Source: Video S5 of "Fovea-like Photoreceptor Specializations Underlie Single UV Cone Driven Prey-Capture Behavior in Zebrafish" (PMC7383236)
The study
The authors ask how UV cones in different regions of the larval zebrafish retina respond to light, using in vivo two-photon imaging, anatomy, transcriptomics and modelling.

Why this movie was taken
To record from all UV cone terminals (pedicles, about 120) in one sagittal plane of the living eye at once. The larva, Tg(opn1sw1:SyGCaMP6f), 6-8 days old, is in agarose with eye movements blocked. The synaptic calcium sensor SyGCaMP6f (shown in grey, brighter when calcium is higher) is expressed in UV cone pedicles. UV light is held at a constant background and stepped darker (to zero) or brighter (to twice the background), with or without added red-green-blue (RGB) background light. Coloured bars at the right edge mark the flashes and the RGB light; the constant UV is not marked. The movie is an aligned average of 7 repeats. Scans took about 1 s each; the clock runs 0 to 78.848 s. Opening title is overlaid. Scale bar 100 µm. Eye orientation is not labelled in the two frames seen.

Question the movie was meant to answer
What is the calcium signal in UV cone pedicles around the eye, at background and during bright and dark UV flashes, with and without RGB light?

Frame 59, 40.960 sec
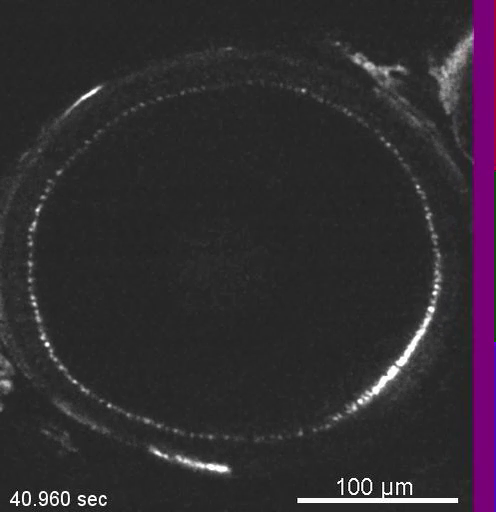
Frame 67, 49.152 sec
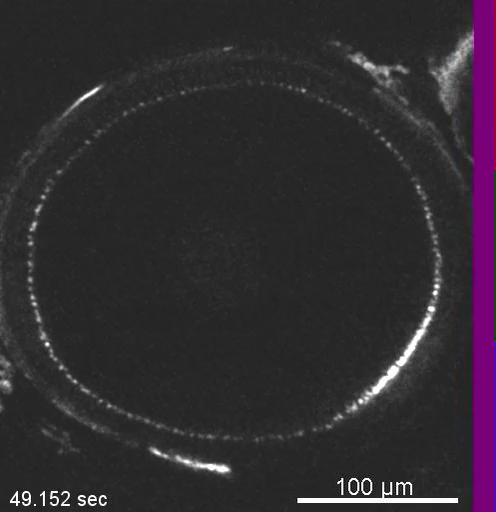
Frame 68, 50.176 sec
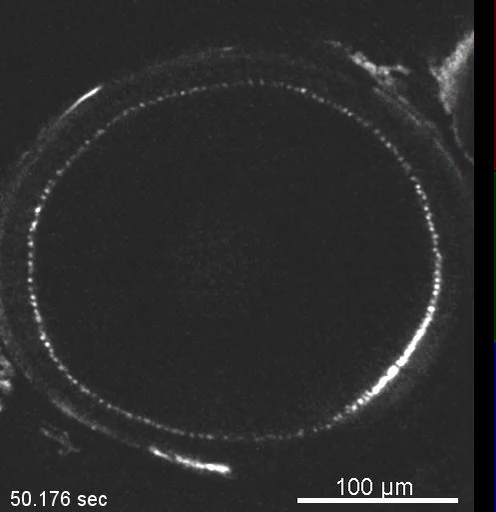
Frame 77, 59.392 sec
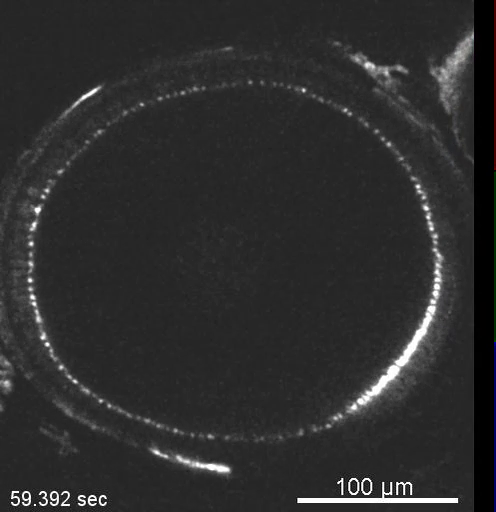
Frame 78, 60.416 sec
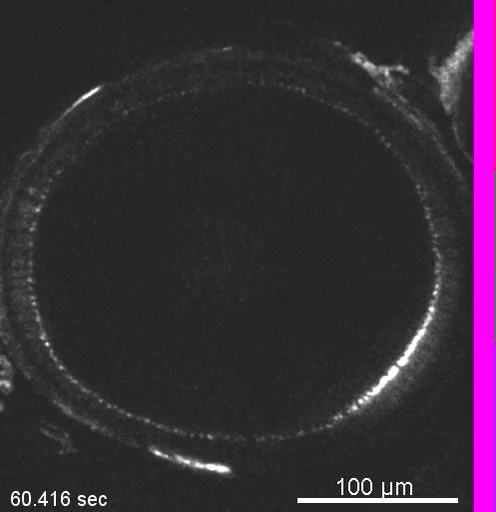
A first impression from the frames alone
RGB light suppresses UV-cone pedicle calcium in one retinal sector and removes the upper part of its range. Seen: when the RGB marks appear at 39.936 sec, upper-arc pedicles fall within about two scans to roughly half. They stay there for about 8 s, and the later UV-dark step brings them back only to about their opening background. The opposite flank loses about 15% and the bottom little. Outer tissue is steady, and the bright-UV floor hardly changes. Established: horizontal-cell feedback from other illuminated cones should raise cone calcium, not lower it. Inference: RGB light acts like a residual UV background, through direct UV-opsin or co-expressed longer-wavelength opsin drive, higher gain in this sector, or stronger RGB illumination there. A sign-inverted or gap-junction input from other cones is a less usual option.

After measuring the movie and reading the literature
Visible light dims calcium in dorsal UV cones
In one larval zebrafish eye, adding red, green and "blue" (415 nm violet) light roughly halved the calcium signal of the ultraviolet-sensing cones in the dorsal quarter of the retina but changed it much less elsewhere; violet light exciting these cones directly is the likeliest cause, and why the effect is strongest dorsally is untested.

The cause cannot be tested with these movies: none has single-LED background steps, a rotated eye or an irradiance map. What can be established is the observation, in one eye.

UV cones lower their calcium when they absorb light. When the RGB mark appears with UV unchanged, background calcium falls below 0.7 of its former level in 23 of 24 dorsal pedicles, against 2 of 78 elsewhere, both beside the border. The matched comparison without RGB gives 1 of 24 and 0 of 78. The fall is complete in about two scans and lasts. Dark steps shrink below 0.6 of their UV-only size in 22 of 24 dorsal and 4 of 78 other pedicles. With RGB, darkness returns dorsal cones to a median 0.85 of opening background, but 8 of 24 exceed it. Tissue brightness and position are steady. Smaller drops occur in 28 of 78 other pedicles, and the strike zone is saturated on display, so the effect is strongest dorsally rather than confined there.

The likely cause is ordinary. The "blue" LED is at 415 nm, and UV cones are known to respond to 405 nm. In the noise movies the one dorsal UV terminal has same-sign 415 nm drive, 0.28 of its UV weight, and the one strike-zone terminal has none; the difference is 0.38 (0.25-0.52). The one nasal terminal is not clearly driven by 415 nm and has a small red weight, which does not fit a violet-only account.

The dorsal excess is unexplained. A template predicts 0.04-0.19 UV background units; dorsal estimates are 0.56-1.05 and inconsistent among themselves. Uneven LED delivery through the objective could do this. So could a real dorsal sensitivity; the paper's sequencing compares only strike zone with the rest. Higher gain may add: UV-bright responses are slightly stronger inside the sector than just outside, which corrects my earlier claim of no UV-only border. Feedback should raise calcium, and might mask violet drive centrally.

The source plots a reduced dark response under RGB in one upper-arc cone, but with a nearly level background (Fig 6D), and its pooled dorsal baseline is less extreme than this eye's. I found no regional UV-only versus RGB comparison in the parts I read. What is left as new is the map in one eye. It matters modestly, because the paper's baseline and dark-light maps were made under RGB. I score it a new case of known violet cross-excitation.

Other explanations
1. Uneven RGB illumination. For: light comes through the objective; a sibling paper lists UV LED at 4 deg and blue at 15 deg; borders span about 10-20 deg. Against: a dorsal terminal in a separate recording also has 415 nm drive. Not excluded.
2. Higher light gain dorsally. My first statement that UV-only responses have no matching border was too strong: UV-bright/background is lower inside than outside at both borders (0.33 vs about 0.41, p=0.001, n=7 vs 8; 0.36 vs 0.46, p=0.014, n=8 vs 7), though background fraction does not differ (p=0.34, 1.0). These differences are small next to RGB (0.46 vs 0.87-0.91). Gain may contribute; unlikely alone (0.1).
3. Dorsal longer-wavelength opsin or shifted sensitivity: fits; no opsin test. Fig 7 sequencing separates only SZ from all non-SZ, so cannot test dorsal.
4. Horizontal-cell feedback: should raise cone calcium. UV-yellow opponency is stated to be restricted to central retina, so it may mask violet drive in SZ; it does not itself lower dorsal calcium.
5. Gap-junction/rod input: red and green weights in the dorsal terminal include zero; n=1, so unlikely (0.05) rather than excluded.
6. Drift, focus, bleaching: rejected as main cause.

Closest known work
Nearest opened: PMC7383236 (source): Fig 6D, one cone with reduced dark response under RGB. Left as new: a sector-wide map, 23 of 24 dorsal pedicles with backgrounds below 0.7, in one eye. 
PMC12008237 (passages read): UV pigment absorbs 405 nm 5.5-fold less than at peak and UV cones were stimulated at 405 nm; direct violet drive is therefore known; also mentions earlier evidence for ectopic green/red pigment in UV cones. No retinal map in the passages read.
PMC7619013 (passages read): UV-yellow opponency of UV cones restricted to central retina; LED set not well placed to separate blue- from UV-cone input. No dorsal suppression in the passages read.
PMC8669161 (passages read): UV-cone zero crossing near 450 nm, so 415 nm is on the suppressive side.
PMC7416113 (passages read): same LEDs, beam angles.
PMC9901936: seen in search, not opened. PMC8514090: tried, not available, so the main cone spectral-tuning paper is unread.

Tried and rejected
Drift, focus and tissue brightness; slow decline (real, 15%, but too small). "No UV-only border": withdrawn after a per-pedicle test found a small bright-step difference. Cell-body loss as a dorsal-only sign: narrowed, since it is reduced elsewhere too. First mmc7 "UV3" ROI was green-dominated and evidently misplaced; only UV7 used. Noise movies were kept every third frame (0.096 s), slower than the 12.8 Hz stimulus; the regression does recover UV responses (z about -6 to -10). Blue/UV ratios use lags 1-2 only; at lag 1 alone the SZ ratio is 0.03-0.19 and dorsal 0.49-0.52. SZ saturation limits any negative there.

